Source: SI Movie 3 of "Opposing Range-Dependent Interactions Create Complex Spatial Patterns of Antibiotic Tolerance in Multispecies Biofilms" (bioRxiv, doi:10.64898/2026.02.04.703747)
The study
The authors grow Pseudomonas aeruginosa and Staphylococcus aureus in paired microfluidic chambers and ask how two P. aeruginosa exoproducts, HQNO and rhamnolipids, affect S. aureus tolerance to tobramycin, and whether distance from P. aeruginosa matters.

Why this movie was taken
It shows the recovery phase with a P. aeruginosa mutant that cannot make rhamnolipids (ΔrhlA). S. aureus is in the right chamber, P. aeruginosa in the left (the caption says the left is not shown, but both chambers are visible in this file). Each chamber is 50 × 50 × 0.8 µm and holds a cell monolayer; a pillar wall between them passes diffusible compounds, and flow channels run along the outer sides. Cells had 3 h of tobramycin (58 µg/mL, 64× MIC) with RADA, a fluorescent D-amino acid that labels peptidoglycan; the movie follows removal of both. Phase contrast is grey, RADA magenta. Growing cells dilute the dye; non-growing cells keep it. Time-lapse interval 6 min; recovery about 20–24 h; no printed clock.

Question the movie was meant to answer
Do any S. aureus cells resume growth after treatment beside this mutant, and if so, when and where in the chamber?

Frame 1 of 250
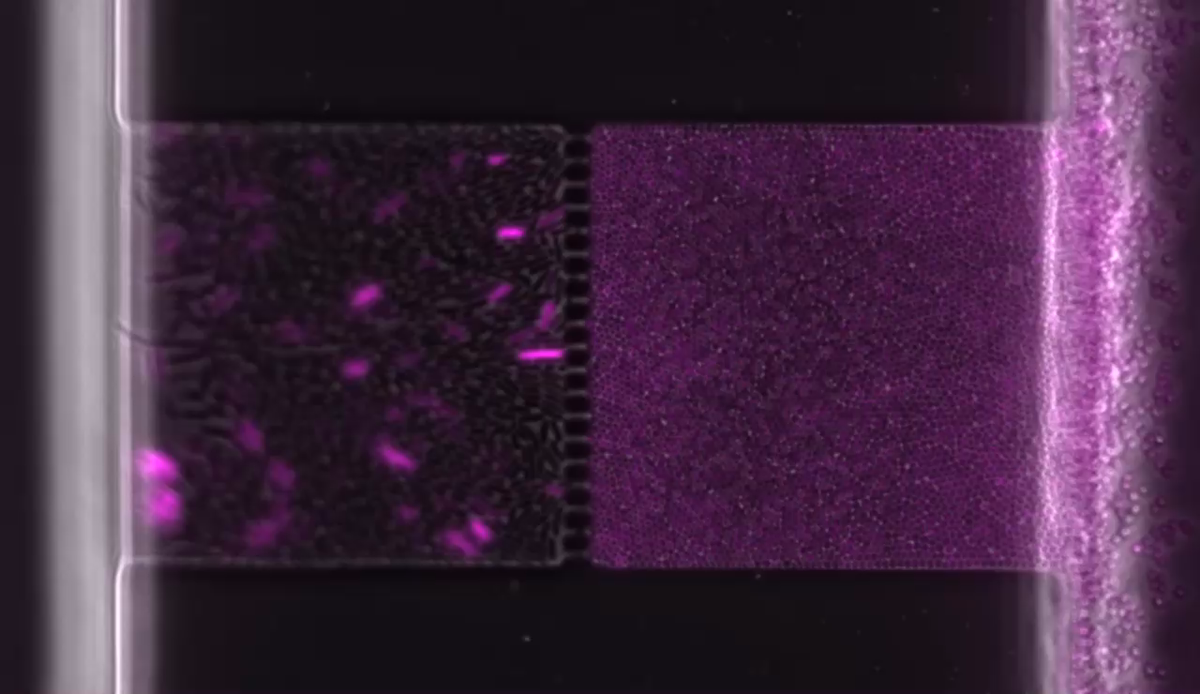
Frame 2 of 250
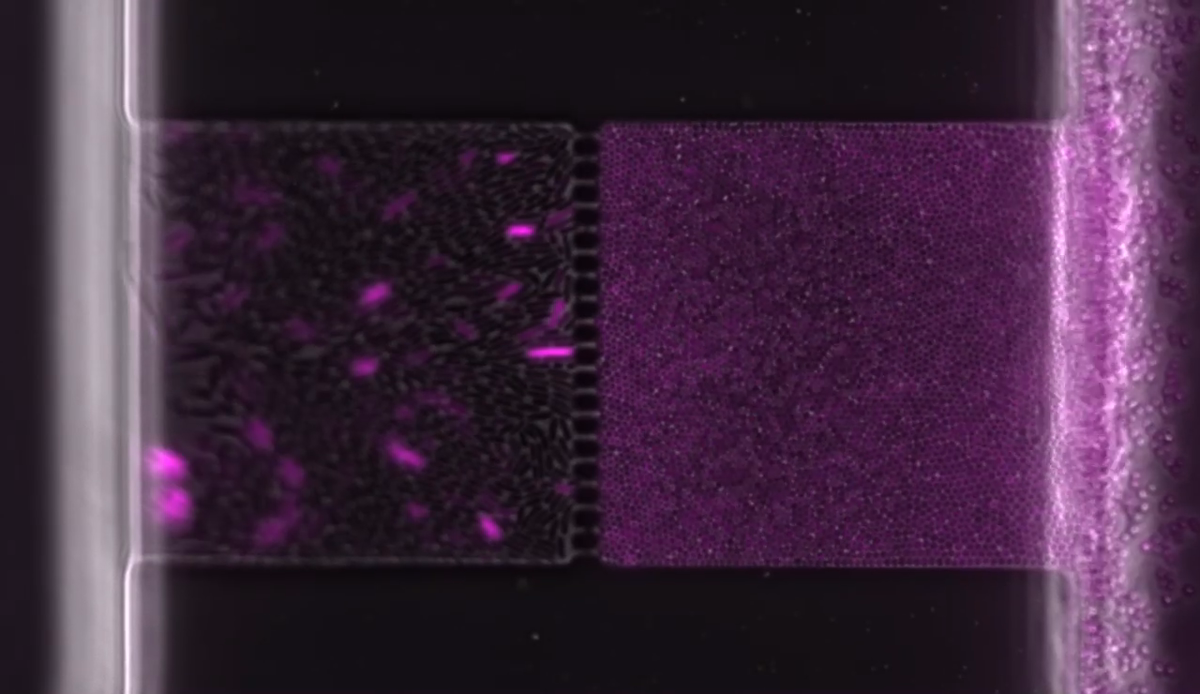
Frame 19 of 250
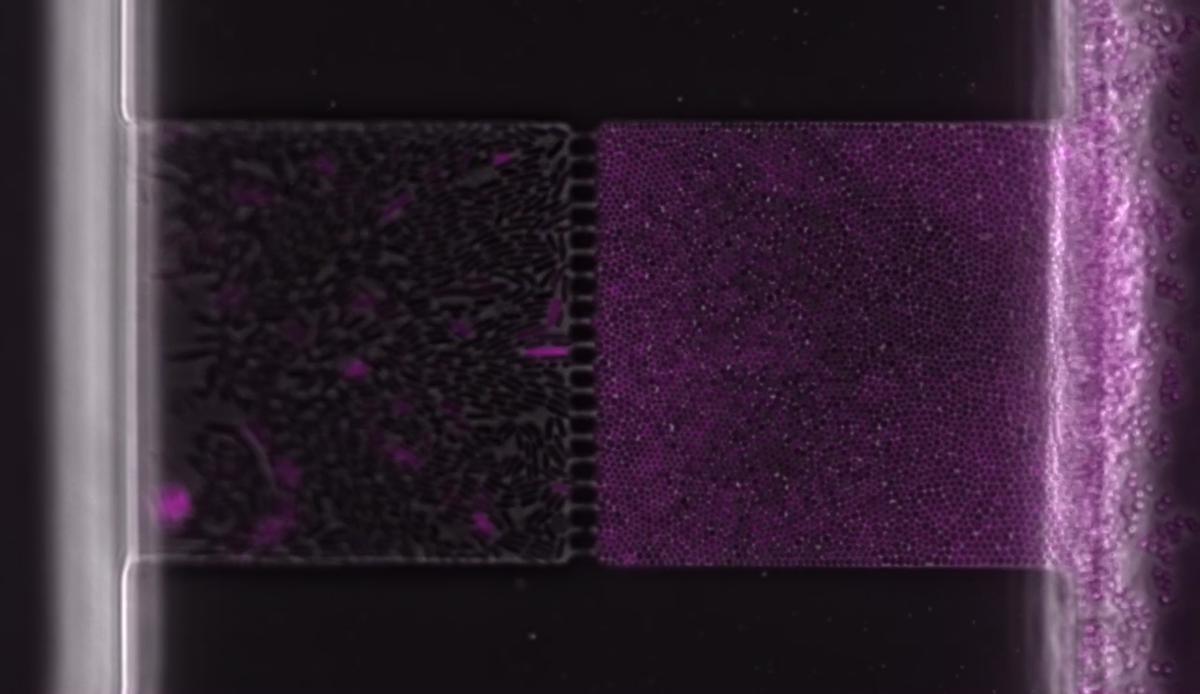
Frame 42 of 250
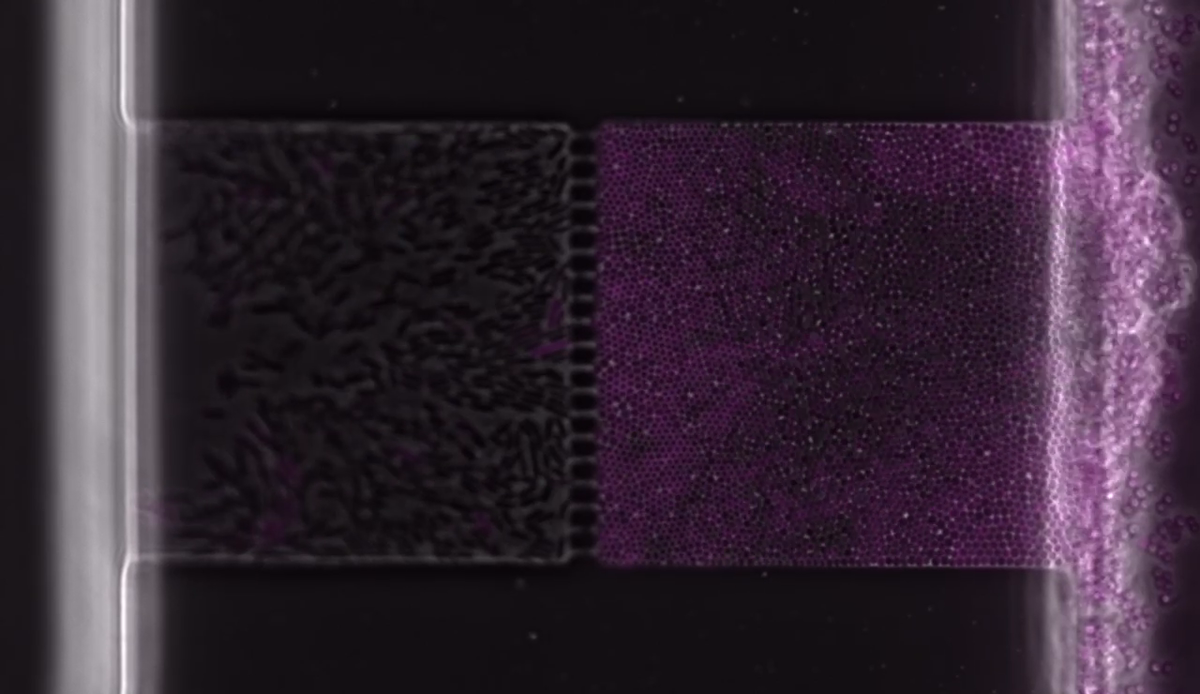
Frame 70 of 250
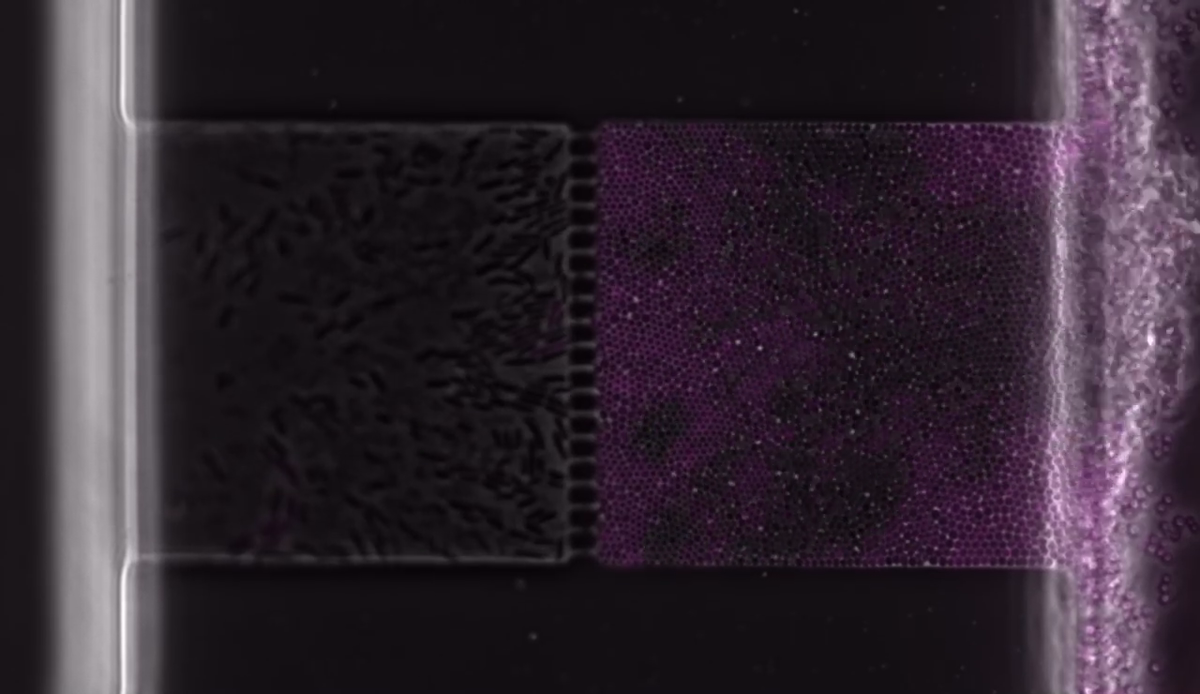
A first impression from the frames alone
S. aureus outflow starts at once, slows, then recovers as clones appear. Seen (notes): cocci already stream outward in the first 6 min, at 8-10 µm/h about 37 µm from the pillars, slow until about 3 h and then pick up before discrete clones are clear. Inference: many treated cells may keep growing on pre-existing capacity and then fail as tobramycin damage takes effect, while a tolerant minority takes over. This would mean recovery is not a simple lag followed by waking. Relaxation of a compressed monolayer after the medium change could add to the early motion. Cocci without P. aeruginosa move at only about 1 µm/h or less, which argues against a purely generic relaxation.

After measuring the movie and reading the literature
Treated staphylococci spread outward, slow, then speed up
In the one movie chamber beside a rhamnolipid-less Pseudomonas, a sheet of Staphylococcus just taken out of a very high antibiotic dose is already moving outward, slows over about two hours and then speeds up again; whether the early motion is cell growth or a crowded layer flattening out is not settled.

What is missing comes first. No early divider was followed to arrest, no drug-phase frame exists, there is no mock medium switch, and only 1 ΔrhlA chamber could be examined. Growth followed by arrest is therefore an inference.

The motion itself is real. When the film begins the S. aureus sheet is already flowing out. The stage jumps 7.85 px between frames 1 and 2, which alone mimics 8.8 µm/h, but after registration the flow remains: in the middle band, 31-36 µm from the pillars, 9.9 µm/h in the first hour, 6.1 at 1.4-2.5 h, 8.6 at 3-4 h and 10.0 at 4-5.7 h. Across all rows the intervals overlap and the side rows do not show the early recovery, so this is a middle-band result.

Speed at the opening sums everything behind it. Locally, the middle rows expand at about 0.2 /h at first, including 6-16 µm from the pillars. By 2 h that side is at 0.07-0.13 /h and its innermost part stays low until about 7 h, while mid-chamber dips and rises. The shift is partial: early and later expansion maps still correlate at 0.6-0.8 up to frame 61. Two of two material patches kept in view gained 46% and 92% in area by frame 41; 6 of 6 control patches gained 7-10%.

Growth is my leading reading, at about even odds. The rate resembles Fig S7, and the few per cent of clone founders in Fig 2B could not expand the whole sheet. Several measurements go the other way. Visible cells in the patches doubled while area rose less, and near the pillars counts kept rising after expansion slowed, so cells were being uncovered as a crowded layer cleared. The Fig S7 match is soft because dye also fades in the control that hardly expands. That control has its own early outflow, with steps up to 4.3 µm/h, more than the first reader stated, though its expansion is a fifth to a sixth of this one. Near-constant dye per patch fits both growth and flattening.

The paper reports earlier and more abundant regrowth without rhamnolipids (Fig S6) but scores dark clusters; I found no early motion in what I read. Figs 3-5 and the images of S3, S4 and S9 were not opened. The nearest work is PMC10090945, where E. coli cells grow after drug removal and then fail. What is left as new is the slow-then-recover motion in a packed S. aureus layer after tobramycin, in one chamber. Drug-phase frames from the paper's 29 ΔrhlA chambers and a drug-free switch would decide.

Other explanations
1. Flattening or relaxation of an overcrowded, partly stacked layer after the medium switch (about 30%). For: frames 2-10 look crowded and then clear to a monolayer; counts rise faster than area; contrast also rises; the no-Pseudomonas control has its own early outflow, with single middle-band steps up to 4.3 µm/h that mostly fade by about 2.5 h, so the first reader's control figure of 'about 1 µm/h or less' is too low. Against: control expansion is about one fifth to one sixth of this one; relaxation alone does not explain re-acceleration in mid-chamber; purely in-plane relaxation would lower visible density, which did not fall. Dye mass per patch is nearly conserved (147x42.0 vs 214x27.3), which fits both.
2. Two populations, nobody arrests: early growers are washed out and replaced by later clones (about 10%). Not excluded, lineages unresolved. Against: near-pillar material stays in view and its expansion falls.
3. Chamber-specific drug or medium access (about 7%). A thick RADA-labelled S. aureus mass fills the right channel from frame 1, unlike the other two movies.
4. Drift or aliasing (about 3%): argued against by registration and NCC.

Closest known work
Nearest, opened in passages: PMC10090945. 'Failed persisters' of E. coli grow after drug removal and then stop (about 2% after ampicillin, 16% after quinolone). Same: abortive growth after washout. Differs: species, drug class, isolated cells; there it is shown cell by cell, here it is only inferred from sheet motion.
PMC12074638 (passages): some E. coli persisters keep growing through ampicillin, others arrest. Differs: survivors only, other drugs.
PMC7406350 (passages): kanamycin-treated E. coli cease growth, which speaks against sustained growth at high aminoglycoside when no protector is present; without voltage the drug is bacteriostatic, and re-polarisation kills. A possible but untested link to HQNO.
PMC5720819 (passages): HQNO protects and rhamnolipids sensitise S. aureus to tobramycin, by plate counts.
PMC12758538: search opening only.
Left as new: the slow-then-recover motion of a packed S. aureus layer after tobramycin, in one chamber.

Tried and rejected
FFT lattice spacing: peaks on the low-frequency edge, not used. Eulerian cell density: confounded by focus and packing; values flat to rising. Material-patch cell counts: kept, but they rise too fast for growth alone and control counts also drift from about 0 to +20%, so they are not a division count. RADA decay as growth readout: rejected, the non-expanding control fades 0.14-0.23 /h in the first half hour. Velocities after about frame 65 near the opening: NCC about 0.6 falling to 0.3, some negative divergences near the exit; not used for claims. Left-chamber speed in the no-Pseudomonas movie: integer-pixel values, not used. Single-lineage tracking: not attempted (cocci about 7 px, layer disordered when it matters). Searches 23, 25, 33, 34, 39 gave nothing close.

